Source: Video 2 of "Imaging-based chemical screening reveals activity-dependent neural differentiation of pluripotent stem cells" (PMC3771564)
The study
The authors differentiate mouse embryonic stem cells (mESCs) into neural cells in monolayer culture, screen about 2,000 bioactive compounds by imaging, and study how one of them, the anti-parasitic drug selamectin, acts on the cultures.

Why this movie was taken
It is part of a clonal analysis. A low dose of pCAG-GFP plasmid was transfected early (day 5 or 6; the paper gives both) so that only sparse cells are labelled and a single cell can be followed. GFP (white on grey) marks the labelled cell and any descendants; it does not report cell fate. Cells were re-plated on day 7 and given 0.3 µM selamectin from day 8 to day 11; a companion movie shows the DMSO control. Single panel, automated robotic microscope, one frame every 2 h, 32 frames (about 62 h if none are missing). Imaging in the experiment ran from day 8 to day 14; which part this clip covers is not stated. No clock or scale bar.

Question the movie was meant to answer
What do a single labelled progenitor and any descendants do over time under selamectin, including whether and when they divide?

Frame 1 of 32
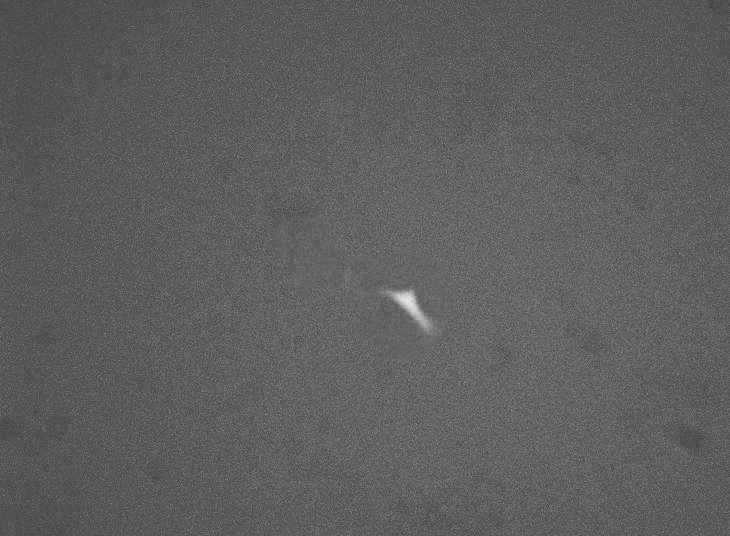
This culture is a monolayer of mouse ES-cell-derived neural cells, in which cycling progenitors normally renew themselves, leave the cycle as neurons, or do both through successive divisions. A progenitor in such cultures typically draws in its processes and rounds up for mitosis, and its daughters then spread again; a young neuron instead stays out of the cycle, migrates and extends neurites. The CAG promoter drives GFP in many cell types, so the reporter shows lineage and shape but not fate. The plasmid is probably mostly unintegrated, so division would split it between daughters and could dim them. Selamectin is a macrocyclic lactone; related drugs gate chloride channels in invertebrates, and some modulate mammalian GABA-A and glycine receptors. The movie asks whether and when a progenitor exposed to it divides, and what its descendants then do.

At the start, one clearly labelled cell lies among neighbours that, lacking GFP, are essentially invisible. It is attached and polarised: a roughly triangular soma tapers into a thick process on one side and a short, thin one on the other. It is therefore not rounded for mitosis. This shape fits an interphase progenitor, but an early migrating neuron could look similar, so its identity rests on what it does next.

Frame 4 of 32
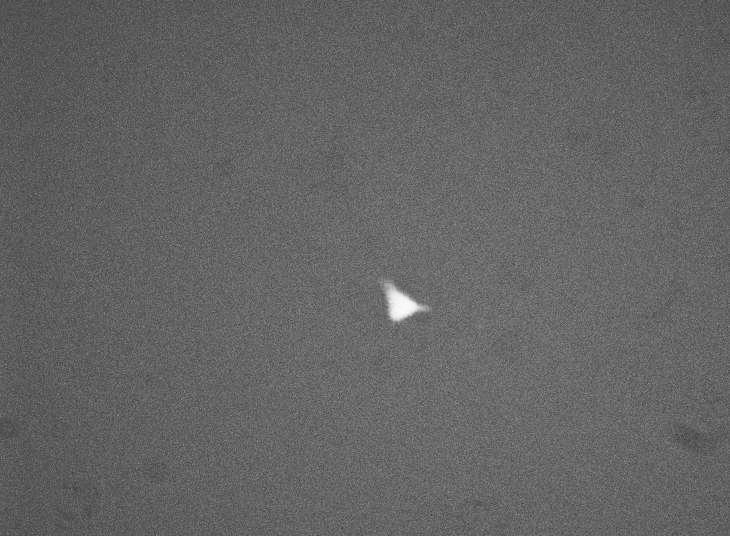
Over about 6 h the labelled cell repeatedly rebuilds its processes without going anywhere, and then draws itself in. It first stretches into a bipolar form with one broad, blunt end, then 2 h later holds three slender processes around a central soma. By now it has pulled most of that back into a compact, angular body with two short stubs. Reach and withdrawal on this scale usually reflect actin-driven protrusion at the tips, with actomyosin contraction and loss of adhesion pulling processes back. The soma stays within about a cell length of its start, so this looks more like probing than directed migration.

The GFP signal summed over the whole cell rises by roughly three quarters in these 6 h. Compaction thickens the cytoplasm and so raises local brightness, but it should not by itself raise the total, so the cell is probably still making GFP from the plasmid; a small overall brightening of the field contributes only a few per cent. The contraction could precede mitosis, but the cell is still cornered and attached, so a passing retraction fits equally well. It remains one cell, with no division so far.

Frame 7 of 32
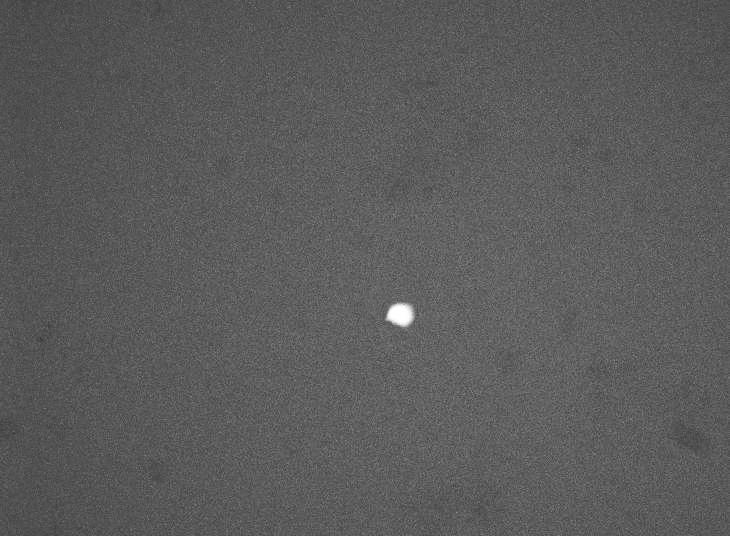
The labelled cell has given up its remaining processes and rounded into a compact ball, so the contraction that had begun earlier went further rather than reversing. It lost its arms in sequence: the short one shrank to a corner within 2 h while the longer one persisted, then both were gone by the next time point, leaving a smooth wedge that has since become nearly spherical with one small point. Loss of adhesions plus cortical actomyosin tension probably drives this, and the soma hardly moves. The GFP signal is now at its most intense, as expected if the same cytoplasm is packed into a taller, narrower body.

This strengthens the case for entry into mitosis, though mitotic rounding itself usually takes well under an hour, so the earlier retraction over several hours would be a G2 prelude. Stress, detachment or early death could also round a cell, but there is no blebbing or fragmentation. It is still one cell, with no furrow visible; two daughters would settle the question.

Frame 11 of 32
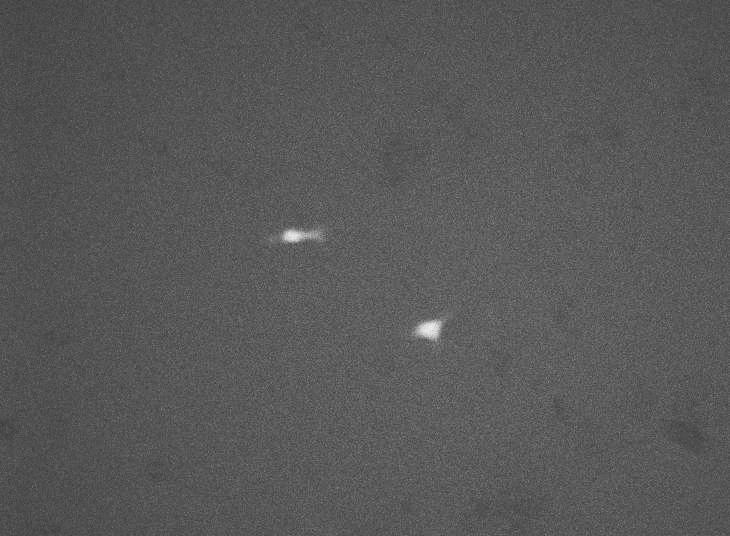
The progenitor has divided, so its rounding was indeed for mitosis and the starting cell was still cycling under selamectin, assuming drug was present at this stage. Between 12 and 14 h the single ball gave way to two labelled cells. No other labelled cell had been nearby, so these are almost certainly its daughters. They had already respread by their first appearance, one a slender bipolar spindle, the other triangular with long curved processes. Furrowing and respreading thus fitted within 2 h. Each is dimmer than the ball, as expected when GFP is shared and cytoplasm flattens.

Over the next 6 h the sisters move apart. The bipolar daughter travels farther and reorients its long axis. The other shifts only slightly and draws its long arms into a compact, cornered body, repeating its mother's cycle of extension and retraction. Their differing shapes and mobility could reflect different fates, but both forms are labile, so only later division or stable neurites would be informative.

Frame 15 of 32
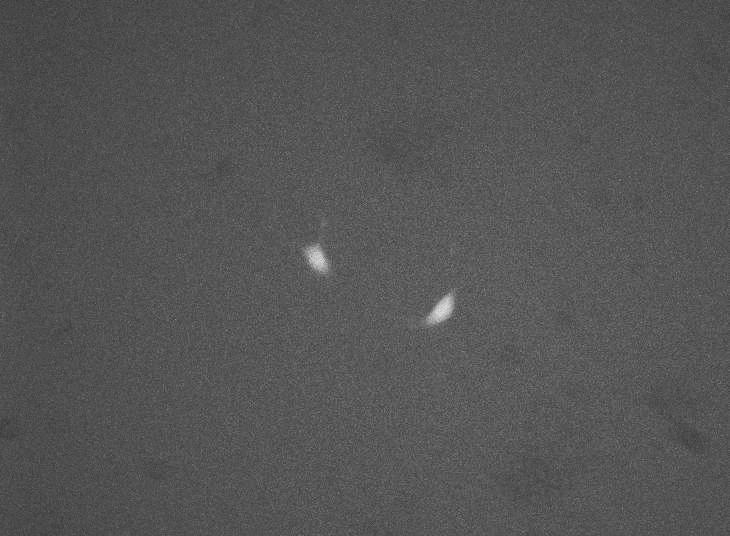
Both daughters stay motile and uncommitted in shape, and neither has divided about 14 to 16 h after their birth. The less mobile sister draws in to a teardrop and then a nearly smooth oval at 26 h, much like its mother before mitosis. By 28 h, though, it has respread as a single crescent-shaped cell with faint tapering ends. Cytoplasmic GFP should pass to both products of a division, so the lack of a second labelled cell argues that this was a passing retraction. Rounding alone is therefore a poor sign of mitosis here.

The other sister keeps rebuilding its polarity, from spindle to compact body with a thin process, back to spindle, then to a short blunt form. It first moves farther away, then turns back, leaving the pair closer than at 20 h. This resembles exploratory migration, probably driven by shifting protrusion and adhesion, rather than attraction. Both could still be in interphase or have left the cycle, since neither has kept a stable neurite.

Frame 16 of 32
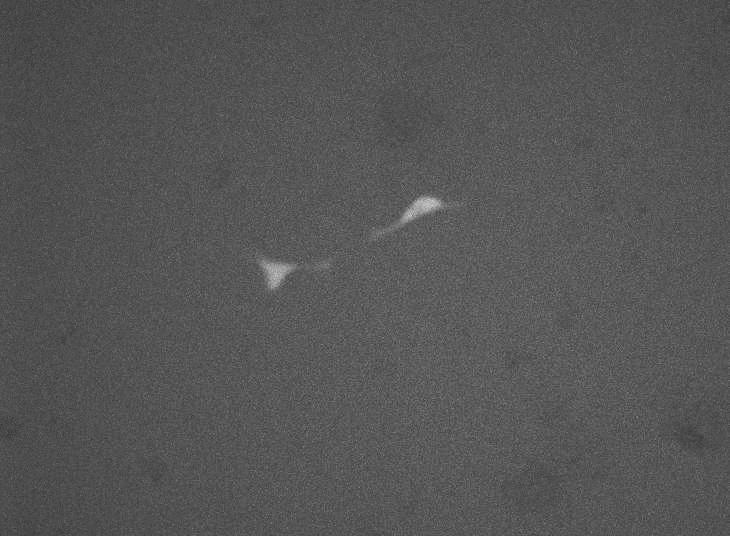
Both daughters have come out of their compact phase and re-extended processes, and the sister I called less mobile has now made the longer move. Its soma shifts by roughly three of its own lengths within 2 h and becomes a bipolar spindle, with a thick tapering process on one side and a fine one on the other. That pace fits active migration, so "less mobile" described a phase rather than a lasting difference between the sisters. This assumes each cell took the shorter path; 2 h gaps cannot fully exclude a swap.

The other sister moves about one cell length and spreads into a triangle, with a faint process ending in a slight swelling, possibly growth-cone-like. Both somata look dimmer, probably because their cytoplasm has thinned. Their long processes point roughly toward each other without visible contact, which could be chance. Neither has divided 16 to 18 h after birth, so cycling and cycle exit both remain possible.

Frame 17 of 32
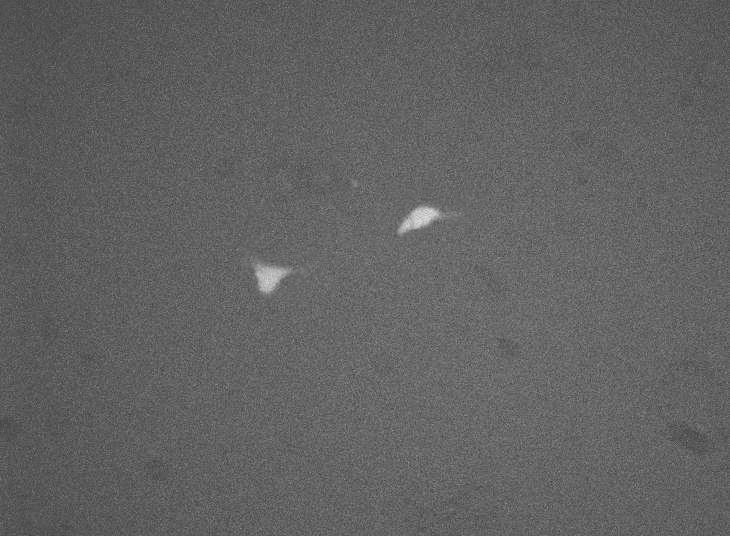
Both sisters stop travelling, and at least one pulls back the process that had pointed toward its sibling. The spindle-shaped sister loses most of its thick, tapering arm within 2 h, leaving a short wedge, while its fine process on the opposite side persists. Its soma moves only a fraction of its length, so its earlier long move was a burst followed by a pause. The triangular sister stays cornered and attached, but its long process, with the swelling at its end, fades to a faint stub. That process was close to the detection limit already, so it may have thinned rather than been withdrawn.

Local loss of adhesion with actomyosin contraction would explain the retraction of the thick arm. Contact repulsion is possible, but no contact was seen. Both cells look brighter, but their whole-cell signals rise by the same quarter or so while the empty field also brightens, so this is at least partly an imaging change and does not show cytoplasm flowing back into the somata. At 18 to 20 h after birth neither has divided, and given the earlier false alarm, this partial compaction is weak evidence for approaching mitosis.

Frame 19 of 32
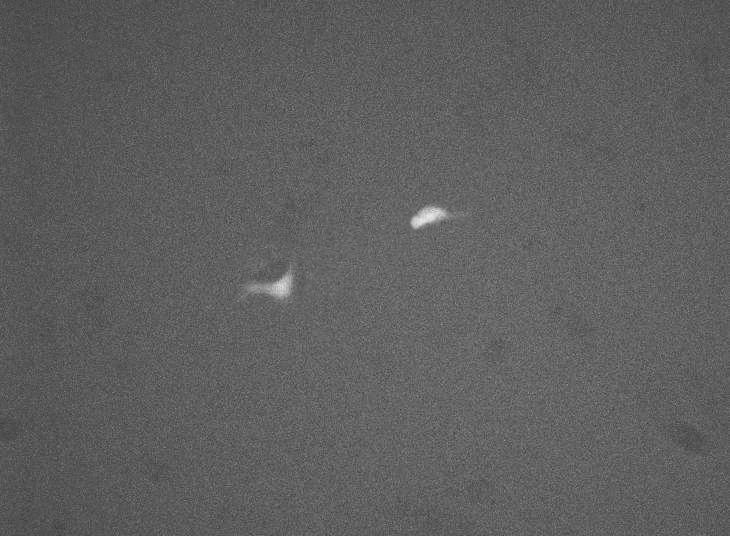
The sisters are now doing different things: one reverses its polarity, while the other compacts around a process it has kept. The triangular sister holds its shape for 2 h and again shows a faint process with a terminal swelling toward its sibling, so its earlier fading was temporary, or the process had merely thinned below detection. By 36 h that process is gone, and the cell has a broad, tapering arm on the opposite side and a short pointed one at an angle to it. Its soma moves less than a cell length, which fits a shift in dominant protrusion, probably by local actin assembly and changing adhesion, rather than sustained migration.

The other sister withdraws its wedge into a blunt, bean-shaped soma. Its fine process on the far side has now lasted about 6 h, making it a candidate leading process or early neurite, though this is too brief to show neuronal fate. At 22 to 24 h after birth, neither has divided or fully rounded up.

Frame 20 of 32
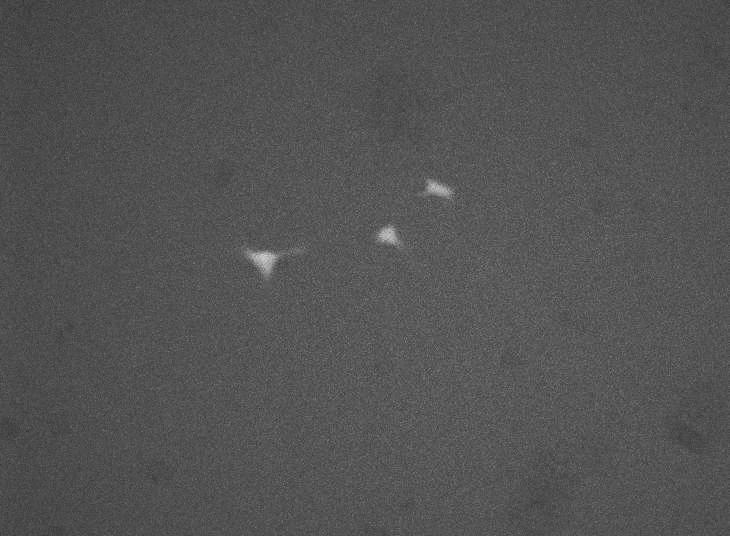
The bean-shaped sister has divided, so this granddaughter generation shows that at least one daughter of the first division was still a cycling progenitor. Between 36 and 38 h it gave way to two smaller, dimmer cells on either side of its old position, each with close to half its GFP signal, as expected when cytoplasm is split evenly. No other labelled cell was close enough to be a likely source. Mitotic rounding, cleavage and respreading all fell within the 2 h gap, and the new cells, one triangular and one short and blocky, are already attached and about two soma lengths apart. Its cycle lasted roughly 22 to 26 h.

The fine process I called a candidate early neurite therefore belonged to a dividing progenitor, and its persistence did not mean cycle exit.

The other sister stays undivided. It has lost its broad arm, moved about a cell length and extended a thin process toward the new pair, so its state remains open. In the companion DMSO clone the first daughter to divide did so about 24 to 28 h after birth, so this one cycle gives no sign that selamectin changed the timing.

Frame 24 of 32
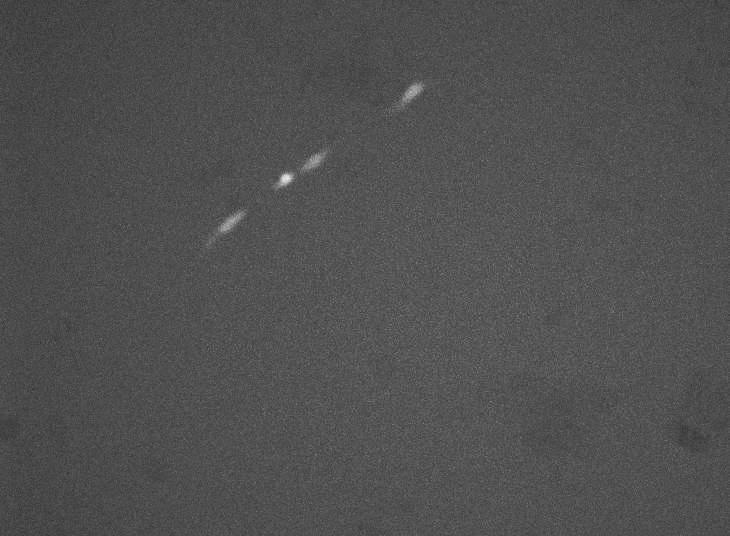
The sister whose state was open has probably divided too, between 42 and 46 h, making both first daughters cycling progenitors. It broadened at 40 h, then drew in its arms and brightened into a nearly round body at 42 h. At 44 h a fourth labelled body is present, but a lumpy cell still sits in her place with about nine tenths of her GFP signal, roughly twice or more that of any other body. It is therefore unlikely to be one of two equal daughters. It is more probably the mother herself late in mitosis, with a blebbing cortex, or two daughters not yet separated; stress could also make it lumpy. The fourth body at 44 h then has no clear source, and could even be a labelled visitor. The two older granddaughters extend, then shorten, and are no longer securely identified by 44 h.

By 46 h four cells of similar GFP content are present, each close to a granddaughter's share, which fits completed division of both sisters and a cycle of about 28 to 34 h for this one. They form a chain, three of them dim spindles lying along the same line. They may be following an unlabelled shared track, such as a neighbour's process, but large moves over 2 h prevent secure identification. The fourth is small and very bright, yet holds no more GFP in total than the others, so it is probably a contracted soma; early death is possible, though it has not fragmented.

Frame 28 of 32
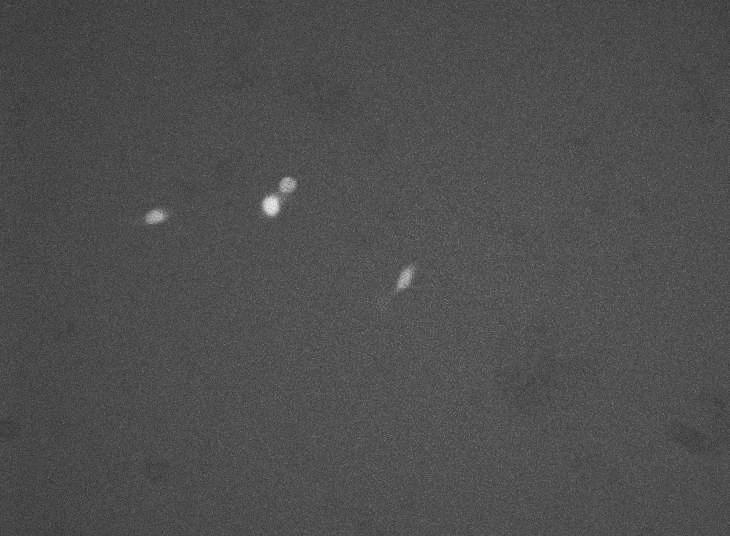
Four labelled bodies are resolved from 46 to 54 h, so the clone is remodelling and moving rather than clearly adding a generation. The chain breaks within 2 h: three cells gather in apparent contact while the outlying cell compacts, and by 50 h all four are separate. Their alignment was therefore transient, which weakens the idea of a lasting shared track, though shifting unlabelled neighbours could still have guided them. The outlying cell probably then goes from compact to triangular to spindle-shaped as it migrates away, while the long process another cell carries at 50 h is not kept, so no stable neurite has appeared.

By 54 h two touching cells are round. They look like a fresh mitotic pair, but a bright ball and a smaller partner were already touching at 52 h, and the bright one holds about twice its partner's GFP, whereas sisters in this clone have shared theirs almost equally. A meeting of existing cells fits better. A bright cell is round at 50, 52 and 54 h; if it is the same one, its signal climbs from equal to the others to about double. Growth toward a delayed mitosis, or a labelled cell hidden against it, could explain that, and stress could explain the rounding. The small bright cell at 46 h did not evidently die, as no fragmentation or loss followed.

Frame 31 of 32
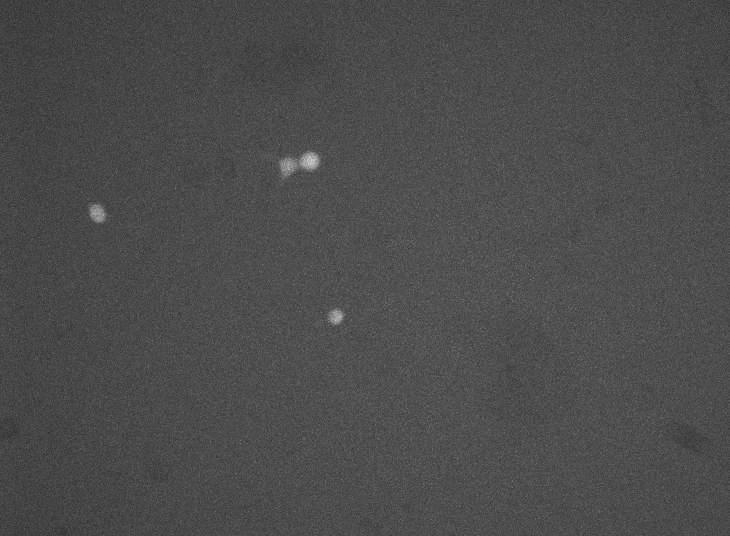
Four labelled bodies are still resolved at 60 h, two that have migrated outward and two staying together. The lower outlying cell migrates along its own process: the process points ahead at 54 and 56 h, the soma moves that way by about two lengths by 58 h, and then the cell rounds up. This fits a leading process that guides the soma and is then withdrawn, rather than a lasting neurite. The cell on the other side also moves outward, then pauses and shortens.

The touching pair appears as one lumpy body at 56 h, probably by overlapping, and separates into two adjoining cells by 58 h. Prolonged contact suggests adhesion, perhaps through cadherins, or confinement by unlabelled neighbours. One partner has tapered. The other is round, and at 60 h it is again the brightest cell, though it no longer holds the twofold excess of GFP seen in the ball at 54 h; the overlap at 56 h hides which partner this is. Prolonged rounding has so far produced no evident division or death. The older granddaughters are now 22 to 24 h old, only just reaching the shortest earlier cycle, and the younger pair about 14 to 18 h, so their failure to divide does not show cycle exit.

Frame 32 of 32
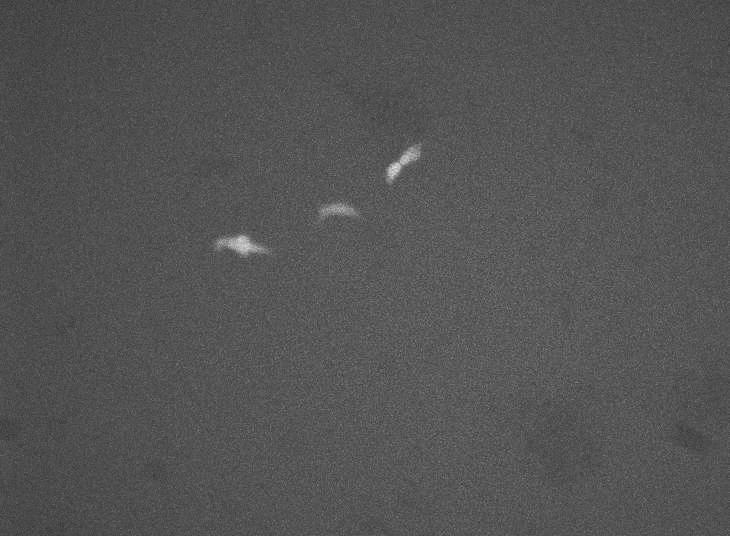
All the labelled bodies have re-extended by about 62 h, so the compact shapes at 60 h were another passing contraction in at least some cells, and none shows signs of death. They now form a loose line: a spindle with arms on both sides, a dim, thin crescent, and two similar bodies meeting at a narrow waist. Renewed protrusion and adhesion probably drive the spreading. The apparent moves reach several soma lengths, so identities are insecure.

The waisted pair could be the earlier touching cells, now elongated and moving together. It could also be new sisters just after division of the round, bright cell: its halves carry nearly equal GFP, and the older granddaughters are now 24 to 26 h old, within the cycle length seen before. A count of four does not exclude this, because the spindle carries more than twice the signal of any other body and could be two overlapping cells, which would make five. One frame cannot decide.

The clone thus ends with two generations of division supported, the timing and pairing of the second daughter's division less certain, a possible third-generation division at the very end, and no stable neurite.

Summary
In this monolayer culture, a single GFP-labelled cell proves to be a cycling, motile neural progenitor. It remodels its processes over the first 6 h, probably through actin-driven protrusion and actomyosin retraction, while its total GFP rises. By 12 h it has rounded up, and by 14 h two cells, almost certainly its daughters, have respread with nearly equal shares of GFP. The daughters migrate, reverse direction and repeatedly extend and withdraw processes, so their shapes do not settle into lasting types. One divides evenly between 36 and 38 h. The other rounds at 42 h and probably divides by 46 h, when four cells of similar GFP content are present. Each division roughly halves the GFP per cell, although spreading also dims the signal locally. From 46 to 60 h four labelled bodies align, scatter, touch and respread. At 62 h a waisted pair and an unusually GFP-rich spindle leave open a further division. No death is evident and no stable neurite is kept. Large moves between 2 h frames leave the later identities insecure, and GFP does not report fate.

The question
The movie answers this partly. The labelled progenitor divides between frames 7 and 8 (12 to 14 h). One daughter divides between frames 19 and 20, about 22 to 26 h after birth. The other probably divides between frames 22 and 24, about 28 to 34 h after birth. The pairing of its products is uncertain, because a body with nearly all its GFP remains at frame 23 beside three other labelled bodies. Both daughters therefore appear to have stayed in the cycle, and the clone reaches four cells. A third-generation division between frames 31 and 32 is possible but unproven; the granddaughters are then only about 16 to 26 h old, so cycle exit is not shown. The companion DMSO clone looks alike in division: its progenitor divides between frames 7 and 8, and its daughters about 24 to 28 h and 28 to 32 h after birth, also giving four cells. One clone per condition shows no clear effect of selamectin on division and cannot exclude one. Fate and drug timing within the clip remain unresolved.

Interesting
1. Compact shapes often relax without division: one daughter became nearly oval at 26 h, then respread as one cell. Retraction may belong to the migration cycle as well as mitosis. I am fairly sure of the shapes, less of the cause. Frames every 5 min with H2B and F-actin reporters, with and without myosin II inhibition, would test this.

2. The sisters' cycles differed by about 4 to 10 h, against 2 to 6 h in the DMSO clone. In cultured spinal cord progenitors most siblings divide within a few hours of each other (PMC6078350). Unequal inheritance of cycle regulators, local signals or chance could explain the gap. Confidence is low, from one pair per condition with an uncertain second division here. FUCCI imaging of many sister pairs, with and without selamectin, then fate staining, would test it.

3. This clone scatters, forms a chain at 46 h, scatters again and forms a loose line at 62 h, whereas the DMSO clone's relatives stay touching or nearly so and mostly rounded. Selamectin could favour motility or weaken contact, or the two spots could differ in unlabelled neighbours that guide or confine cells. Confidence is low, because these are single clones and chance alignment is possible. Tracking many clones per condition with a membrane dye on all cells would test it.

